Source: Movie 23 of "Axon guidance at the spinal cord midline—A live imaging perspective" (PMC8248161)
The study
The authors culture the intact spinal cord of chicken embryos, dissected about one day after in ovo electroporation (around stage HH22), and film single dI1 commissural axons as they navigate the floor plate, the ventral midline target of these axons.

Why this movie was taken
It is part of the high-magnification series filming axons together with floor-plate cells, with no gene knockdown. Magenta is membrane-bound tdTomato in dI1 neurons (Math1 enhancer); green is membrane-bound EGFP in floor-plate cells (Hoxa1 enhancer), here their basal feet. The white arrowhead marks the growth cone; white arrows mark points of interest. Spinning disk microscopy, deconvolved; the paper gives one stack every 5–15 min for such recordings. The clock is in hours (1.25 h in the first frame). At t = 2 h the time-lapse pauses and the movie steps through the Z-stack, so changes there are depth, not time; the last frame, green only and without a clock, probably belongs to this. Rostral is up. Scale bar 5 µm.

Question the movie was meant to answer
How does the growth cone's shape change over time in the floor plate, and how is it positioned relative to the basal feet?

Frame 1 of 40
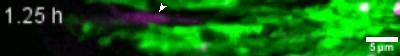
A dI1 commissural growth cone is entering the floor plate, the glia-like ventral midline of the spinal cord, along a lane between the basal feet of its cells. dI1 neurons sit in the dorsal cord and send axons ventrally. Other work shows that netrin-1 and Shh help draw them to the midline, that contacts between axonal axonin-1/contactin-2 and floor-plate NrCAM let them enter, and that Slit–Robo and other repulsive signals act before they turn rostrally along the far side. These repellents are usually said to push axons out, but SlitC fragments on the feet may instead keep growth cones straight by limiting exploration [PMC7775108]. Floor-plate cells span from the canal to the basal surface, where in chick their feet split into pillars broad along the axons' path and thin rostrocaudally, leaving narrow corridors [PMC7775108].

At 1.25 h the tdTomato-labelled growth cone is slender, a spindle a little under 2 µm wide that tapers into a thin leading tip. EGFP-labelled feet flank it rostrally and caudally, and they run largely parallel to its transverse course. The tip points into an EGFP-poor lane, which may hold unlabelled axons or feet, since electroporation is mosaic. The narrow shape fits confinement between feet, but this ventral view sees the growth cone edge-on: in other recordings of this study, dI1 growth cones in the floor plate are thin rostrocaudally and enlarged dorsoventrally. One frame cannot show movement.

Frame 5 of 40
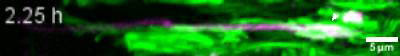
The growth cone hesitates, then travels quickly through the floor plate, and its shape changes as it meets the basal feet. At 1.50 h its body has not moved forward and its leading process is about 3 µm shorter. The tip then covers roughly 8–11 µm per 15 min, leaving a thin tdTomato-positive axon behind it. That is nearly 40 µm/h, faster than the 26 µm/h reported from a kymograph of control axons in the chick floor plate [PMC7946425]. It does not stay in the EGFP-poor lane: by 1.75 h its leading part lies against an EGFP-labelled foot, where the two labels overlap, while its rear is tdTomato alone. This suggests close apposition, though stacking in depth could look the same.

At 2 h the front is forked, with a rostral and a caudal prong on either side of a gap, and a bright EGFP-positive spot sits in the crook. The growth cone is probably straddling a foot, extending actin-driven protrusions on both sides. By 2.25 h a single widened front lies farther along, amid bright EGFP. One prong may have retracted while the other became the leading edge, or the two may have rejoined; this sampling cannot tell. So the spindle seen at entry was one transient state.

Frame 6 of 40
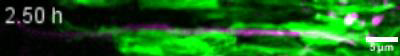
The growth cone has probably moved on, leaving a consolidating axon among the EGFP-labelled feet. The broad tdTomato/EGFP overlap of 2.25 h has become a process about 1 µm wide, little thicker than the older shaft, that bends slightly caudally and tapers. Its visible end has gained no distance, but a second, broader tdTomato-positive patch lies about 1–3 µm beyond it, joined by dim signal and half hidden by the scale bar. That patch may be the growth cone, or one of the rounded bodies. At its recent pace the growth cone would already be beyond the field, and no arrowhead marks it here. Slowing and narrowing, by drawing in lateral membrane to fit between feet, is the alternative.

The rounded tdTomato-positive bodies just rostral to the front have multiplied and rearranged. They overlap EGFP and lay ahead of the growth cone from the start, so they are probably unrelated material.

The small swelling farther back on the shaft has flattened, so it was transient. The flanking feet also change outline. Tissue and axon together have slipped slightly caudally, but other recordings of this study show that floor-plate feet are highly dynamic, so some real remodelling is likely.

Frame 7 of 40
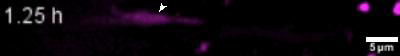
The dI1 growth cone is back at its entry stage: the clock has returned to 1.25 h and only tdTomato is shown, so the floor-plate feet are simply not displayed. Seen alone, the growth cone is a compact spindle about 9 µm long and just under 2 µm wide that extends one leading process of about 5–6 µm. A short spur projects rostrally near its rear, perhaps a side protrusion. This supports the slim, polarised shape described at entry, with growth probably concentrated at one tip.

A faint tdTomato-positive process already lies ahead. It starts about 3 µm beyond the tip, about 2 µm more caudal, and runs on for some 17 µm in the same transverse direction. It may be an earlier dI1 axon that the growth cone could follow, although no contact is visible.

Bright rounded bodies also lie far along the route before the growth cone arrives, which shows that they formed independently of it. They are probably debris or other labelled material.

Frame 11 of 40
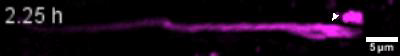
The growth cone regroups before its fast run. Its leading process shortens by about 3 µm by 1.50 h while the front becomes blunter, so it probably withdrew one probe. The tip then advances a fairly steady 8–11 µm per 15 min to 2.25 h. At 1.75 h the front steps caudally, and the trailing axon keeps that step as a bend, softened and a few micrometres farther back. This would fit a shaft that consolidates along the path taken while being pulled somewhat straighter, though slight tissue movement could add to it.

tdTomato alone shows the fork at 2 h as a real split in the growth cone: a straight, thin rostral prong and a thicker, irregular caudal one. By 2.25 h one slender shaft runs through that place, roughly in line with the fork base and rostral prong. The caudal prong was therefore probably withdrawn or drawn forward. Another recording in this study shows the same sequence, with one branch retracting while the other grows on. In mouse floor plates, too, splits appear transient, with a single growth cone re-forming [PMC7775108]. A narrow slit still divides part of the new front, so it is not a simple single swelling.

A dark gap separates the rounded body from the growth cone, again suggesting unrelated material.

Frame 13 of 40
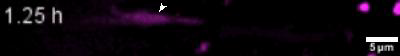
Between 2.25 and 2.50 h the growth cone's wide, slit front, about 2–2.5 µm across, gives way to a single process roughly half as wide and close to the width of the older shaft. The whole axon slips about 0.7 µm caudally with the tissue, and its end turns about 1 µm further caudally. The visible end makes no gain, against a net 25 µm or so since 1.25 h. However, clear tdTomato signal reappears just beyond it, broader than the process and partly covered by the scale bar. The growth cone has therefore more likely moved on than stopped, leaving shaft behind, although that signal could be another labelled body. Merging or withdrawal of the second branch of the front remains possible. The caudal step in the trailing shaft persists, so the older axon is fairly stable while its front keeps remodelling. The rounded bodies rearrange without visibly joining the axon.

A faint process runs parallel to the shaft at 2.50 h, about 2 µm caudal to it. The clock then returns to 1.25 h, a replay rather than retraction, and the faint process ahead of the spindle is seen again. Its position there should not be matched directly to the later shaft, because the tissue shifts caudally by roughly 1 µm or more in between. At most, this axon runs alongside an earlier one.

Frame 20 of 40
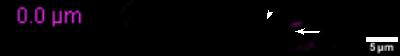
The growth cone has not vanished: time is held at 2 h and the movie has entered its depth series, so the near-empty 0.0 µm plane lies at one edge of the growth cone's depth. Only two faint tdTomato patches appear there, one at the tip of the rostral prong and one just ahead of the caudal prong, on either side of the marked gap. The forked body and the shaft lie at other depths, so the growth cone is probably tilted, with its leading edges reaching this level first. Whether this side is apical or basal is not stated.

The replay up to the pause adds one detail. At 1.75 h the tip ends close to the start of the faint process ahead, and at 2 h the caudal prong lies along its route while the rostral prong diverges. Perhaps one prong follows an earlier axon while the other explores. The caudal patch could then belong to that process instead; deeper planes should help decide.

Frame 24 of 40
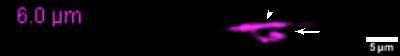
The forked dI1 growth cone proves to be a single, three-dimensional structure straddling a gap, with its two arms reaching different depths from its body. Time is still held at 2 h. The rostral prong's tip, faint at 0 µm, is clear by 1.5 µm, and each deeper plane adds more of its rear until it joins the growth cone's body at 4.5–6 µm. It therefore slopes through several micrometres of tissue, although axial blur exaggerates that depth. Such depth fits other work in which chick commissural growth cones between floor-plate pillars are elongated dorsoventrally [PMC7775108].

The caudal prong becomes distinct only by 3 µm. At 6 µm it ends in a bright swelling, connected to the body by a thin, curved strand that encloses a tdTomato-free space about 1–2 µm wide. The membrane is probably bending around an obstacle, perhaps a basal foot, but these planes do not show EGFP.

The faint caudal patch at 0 µm lies ahead of this prong and fades as the prong appears. It is more likely part of the faint process seen earlier, which would then lie mostly at a shallower level in this stack than the prong. A faint trace also extends ahead of the rostral prong at 6 µm: a filopodium or an earlier axon.

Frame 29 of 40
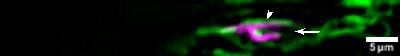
The forked growth cone appears to wrap around floor-plate material: with EGFP restored, a small labelled profile, roughly 1.5 by 1 µm, sits in the crook of the fork against the inner curve of the caudal prong. Time is still held at 2 h. The overlay carries no depth value, but its tdTomato outline closely matches the 7.5 µm plane. This strengthens the idea that the growth cone straddles a basal foot, and because it is seen within about one plane, stacking in depth is a less likely explanation. The rest of the gap is EGFP-poor and could hold unlabelled feet or axons.

By 7.5 µm the thin strand of 6 µm has become a thick neck, so the caudal prong is firmly rooted at this depth while the rostral one fades. An EGFP-labelled foot runs along the rostral prong's outer side, and the trailing part overlaps another. The growth cone is therefore probably moulded by feet both beside it and between its arms, though contact is below this resolution.

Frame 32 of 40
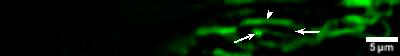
The floor plate shows that the fork encloses a real EGFP-labelled profile, probably part of a basal foot. No time appears to have passed: this is still the 2 h pause, with tdTomato removed and the other structures unchanged, so the growth cone is hidden rather than withdrawn.

Seen alone, the newly marked profile measures about 1.5 by 1 µm, and its rear edge continues under the growth cone's neck. Membranes there are closely apposed or blurred together. A faint EGFP streak lies ahead of it between the prongs, nearly continuous with it, so the profile may be the brightest part of a thin, elongated foot.

The growth cone's body occupies an EGFP-poor lane between this profile and the long rostral foot. The body therefore probably fits between feet and splits around one, though whether the foot caused the split is not shown. In earlier work, growth cones pass singly between glial processes of the chick floor plate [PMC7775108], which fits this arrangement.

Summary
A dI1 commissural axon crosses the floor plate by extending a growth cone that repeatedly reshapes among the basal feet. In other work, attractive and adhesive cues draw these axons in, and repulsive signals later help expel them or keep them straight [PMC7775108]; this movie tests none of these. At 1.25 h the growth cone, seen edge-on, is a slim spindle with one leading process, entering a lane between EGFP-labelled feet. By 1.50 h that process has shortened by about 3 µm. The tip then advances roughly 8–11 µm per 15 min until 2.25 h, faster than the 26 µm/h reported from a kymograph of control axons [PMC7946425], stepping caudally at 1.75 h and leaving a bend in the trailing shaft. At 2 h the front is forked, and the depth series shows both prongs joining one body, with an EGFP-labelled profile in the crook. By 2.25 h the fork has given way to a wide, slit front, and at 2.50 h to a process about as thin as the older shaft. The growth cone has probably moved on, under the scale bar or out of the field; slowing and narrowing is the alternative.

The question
Partly answered. The growth cone's shape changes clearly: spindle (frames 1, 7 and 13, 1.25 h), blunt front, fork at 2 h, wide slit front at 2.25 h (frame 11). The thin process at 2.50 h (frame 6) is probably shaft rather than another growth-cone shape. Its position is clearest at 2 h. Frame 24 shows the caudal prong curving around a tdTomato-free space at 6 µm depth, frame 29 shows an EGFP-labelled profile in the crook, and frame 32, with EGFP alone, confirms the profile is real. The growth cone thus lies between feet and probably straddles one. Direct contact is below this resolution, the profile is not traced to its cell, and depth is shown only at 2 h, so whether feet cause the shape changes remains open.

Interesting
1. The caudal prong hooks around the EGFP-labelled profile, then is gone as a separate arm by 2.25 h. Another recording in this study shows one branch of a split growth cone retracting, and in mouse floor plates about 9% of growth cones carrying the normal SlitC receptor split, against 49% when it cannot sense SlitC [PMC7775108]. The growth cone may be sampling or gripping a foot before choosing a path. I am fairly sure of the arrangement, unsure of its function. Faster volumetric imaging of many forks, expansion or electron microscopy, and lowering adhesion molecules or SlitC sensing in single axons would test it.

2. A faint tdTomato-positive process lies ahead at 1.25 h (frame 13), and the growth cone's tip reaches its near end at 1.75 h. At 2 h the caudal prong lies along its route in projection, but by 2.25–2.50 h the shaft runs about 1.5–3 µm rostral to the faint signal. The growth cone may have touched an earlier axon and then left it. Low confidence, because the process is faint and, at 2 h, its visible part seems mostly shallower in the stack than the prong. Two-colour labelling of early and late dI1 axons, or laser cutting the earlier one, would test it.

3. The leading process shortens just before the fast run. This could be regrouping after a failed probe, or ordinary fluctuation. Low confidence, from one axon with 15-min sampling. Imaging every minute across many axons, with an actin reporter, would show whether withdrawal regularly precedes advance.

